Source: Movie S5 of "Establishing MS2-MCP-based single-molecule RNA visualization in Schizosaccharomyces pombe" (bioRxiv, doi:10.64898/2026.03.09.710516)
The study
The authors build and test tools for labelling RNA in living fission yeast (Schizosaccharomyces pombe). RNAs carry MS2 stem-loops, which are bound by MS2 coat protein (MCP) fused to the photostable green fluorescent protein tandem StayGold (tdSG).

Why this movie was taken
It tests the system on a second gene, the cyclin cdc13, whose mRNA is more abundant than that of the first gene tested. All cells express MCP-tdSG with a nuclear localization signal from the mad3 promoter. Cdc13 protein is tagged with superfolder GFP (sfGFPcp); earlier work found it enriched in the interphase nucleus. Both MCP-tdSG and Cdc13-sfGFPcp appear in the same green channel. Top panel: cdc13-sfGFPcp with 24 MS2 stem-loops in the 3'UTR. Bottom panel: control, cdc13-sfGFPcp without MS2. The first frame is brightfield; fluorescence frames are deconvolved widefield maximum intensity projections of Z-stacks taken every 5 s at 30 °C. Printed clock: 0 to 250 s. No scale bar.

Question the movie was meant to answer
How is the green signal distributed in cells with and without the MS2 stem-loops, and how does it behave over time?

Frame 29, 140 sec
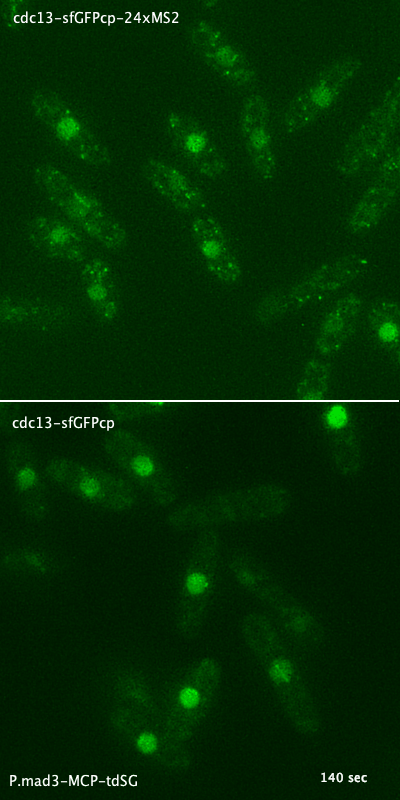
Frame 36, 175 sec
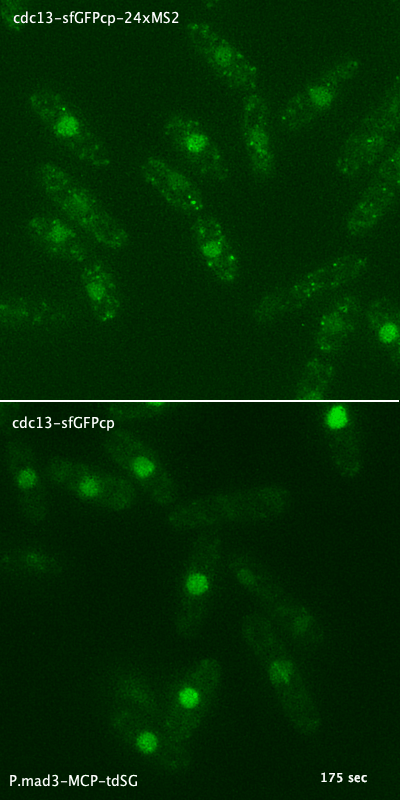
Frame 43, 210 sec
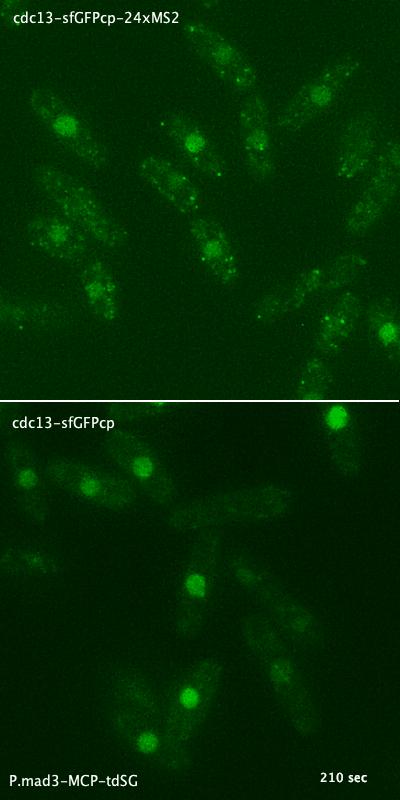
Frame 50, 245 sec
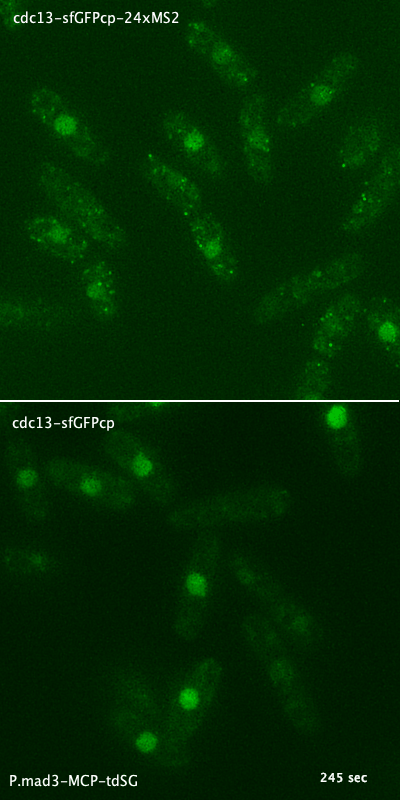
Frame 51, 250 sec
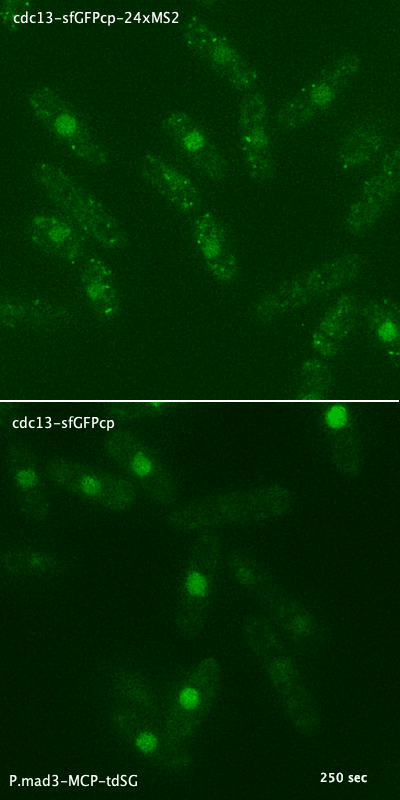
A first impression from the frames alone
Cdc13 mRNA persists while its protein is destroyed in the same mitotic cell. Frames show: nuclear Cdc13 and the bar fade from about 150 s to near cytoplasmic level by 250 s, while mobile puncta remain along the cell. Neighbouring interphase nuclei only bleach. Established: the anaphase-promoting complex drives Cdc13 proteolysis at the metaphase-to-anaphase transition. Inference: cyclin loss here needs no matching message loss, so the daughters may inherit cdc13 mRNA. Seeing message and protein together in one live cell at this moment is unusual. Only one tagged cell shows it.

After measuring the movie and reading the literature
Cyclin message dots outlast the protein at anaphase
In one dividing yeast cell the cyclin protein disappears within about two minutes while dots marking its messenger RNA remain, which the paper already shows in its Figure 3F using this same cell.

The limits come first. This is one cell, the movie ends before it divides, and the dot count cannot detect an extra mRNA loss smaller than about 45%. Message integrity by mitotic stage needs two-colour FISH, which cannot be run here.

Within those limits the observation is right. In the long mitotic cell of the tagged strain, nuclear Cdc13 and the spindle bar vanish while mobile dots stay. Between 85-130 s and 205-250 s the nuclear excess falls to 0.29 of its value; 11 of 11 interphase cells, which only bleach, keep 0.70-0.78. Corrected for bleaching, the nucleus is flat for about two minutes and drops from about 135 s. The bar goes at the same time. The one untagged mitotic cell in this movie falls to the same 0.29, so the loss does not need the RNA tag.

Over the same windows the dots go from 14.9 to 12.0 per frame, a ratio of 0.81 against a mean of 0.79 (0.55-0.96) in seven interphase cells. They do decline, but not detectably faster than in cells that keep their protein. Late in the movie the untagged mitotic cell has 0.3 per frame, although early on, with nucleus and bar included, it gives 9.4 false detections. The late dots are therefore mostly MS2-dependent. Movie S6 shows no tagged cell losing Cdc13; three of three measured tagged cells already without it carry dots, while two untagged mitotic cells start at 12-14 detections and fall to about 2.

The reader's interpretation is only partly supported. Destroying a protein by proteolysis is not expected to remove its message (inference), and about 100 s is too short to test stability. Inheritance by daughters was not observed. That the dots are whole messages rests on population FISH counts of 27.5 for coding sequence and 26.2 for loops, with 27.5 in the strain without loops, none sorted by stage.

The finding was not overlooked. The lower kymograph of Fig. 3F is, by eye, this very cell. Fig. 3G follows another cell for about half an hour with dots present, and Fig. S5B shows late-mitotic cells with protein gone and dots present. The text says that both the protein, "which is degraded in mitosis", and the mRNA could be tracked. Earlier fixed-cell work measured cytoplasmic cdc13 mRNA in binucleated cells, and the protein kinetics are published.

What remains unprinted is a dot count aligned to anaphase. In many cells it would be a useful small measurement, but the expected answer is the ordinary one.

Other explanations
1. Photobleaching explains the protein loss: rejected; 11 of 11 interphase cells keep 0.70-0.78 over the same windows, against 0.29.
2. Puncta are protein or noise: rejected for most late puncta (12.0 against 0.3 per frame in the untagged mitotic cell); a minority of early detections can be this.
3. A real partial mRNA fall hidden by detection: about 15%. The test is blind below roughly 45-48% extra loss.
4. MS2 fragments after decay of the coding sequence: about 7%. The needed test, two-colour FISH sorted by mitotic stage, cannot be run here and is not in the paper for cdc13.
5. Focus drift: under 3%; frames are Z-projections and the cytoplasm fades nearly like its neighbours.

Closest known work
Nearest: the source preprint, opened: same cell and same contrast. Left as new: only a dot count aligned to protein loss, n = 1.
PMC10411910 (opened by keyword): cdc13 smFISH in mononucleated and binucleated cells, so cytoplasmic message was measured after nuclear division; differs: fixed cells, no protein in the same cell.
PMC12440626 (opened by keyword): live Cdc13-sfGFP, export before mitosis and degradation at metaphase-to-anaphase; no mRNA passage found.
PMC6488275 and PMC9457408 (opened by keyword): Cdc13 protein and cell size or cycle; no relevant mRNA passage found.
PMC4770384 (S. pombe RNA turnover; abstract only), not opened.

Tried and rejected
A threshold scaled to each cell's bleached cytoplasm gave 1.11 for the mitotic cell but raised false counts 2.4-fold in the untagged mitotic control, so it is not used as evidence. A first control measurement had misplaced nucleus centres, redone. A first kymograph was mirrored, corrected. Keyword search of PMC1885965 gave no half-life passage, so no cdc13 mRNA half-life is cited.

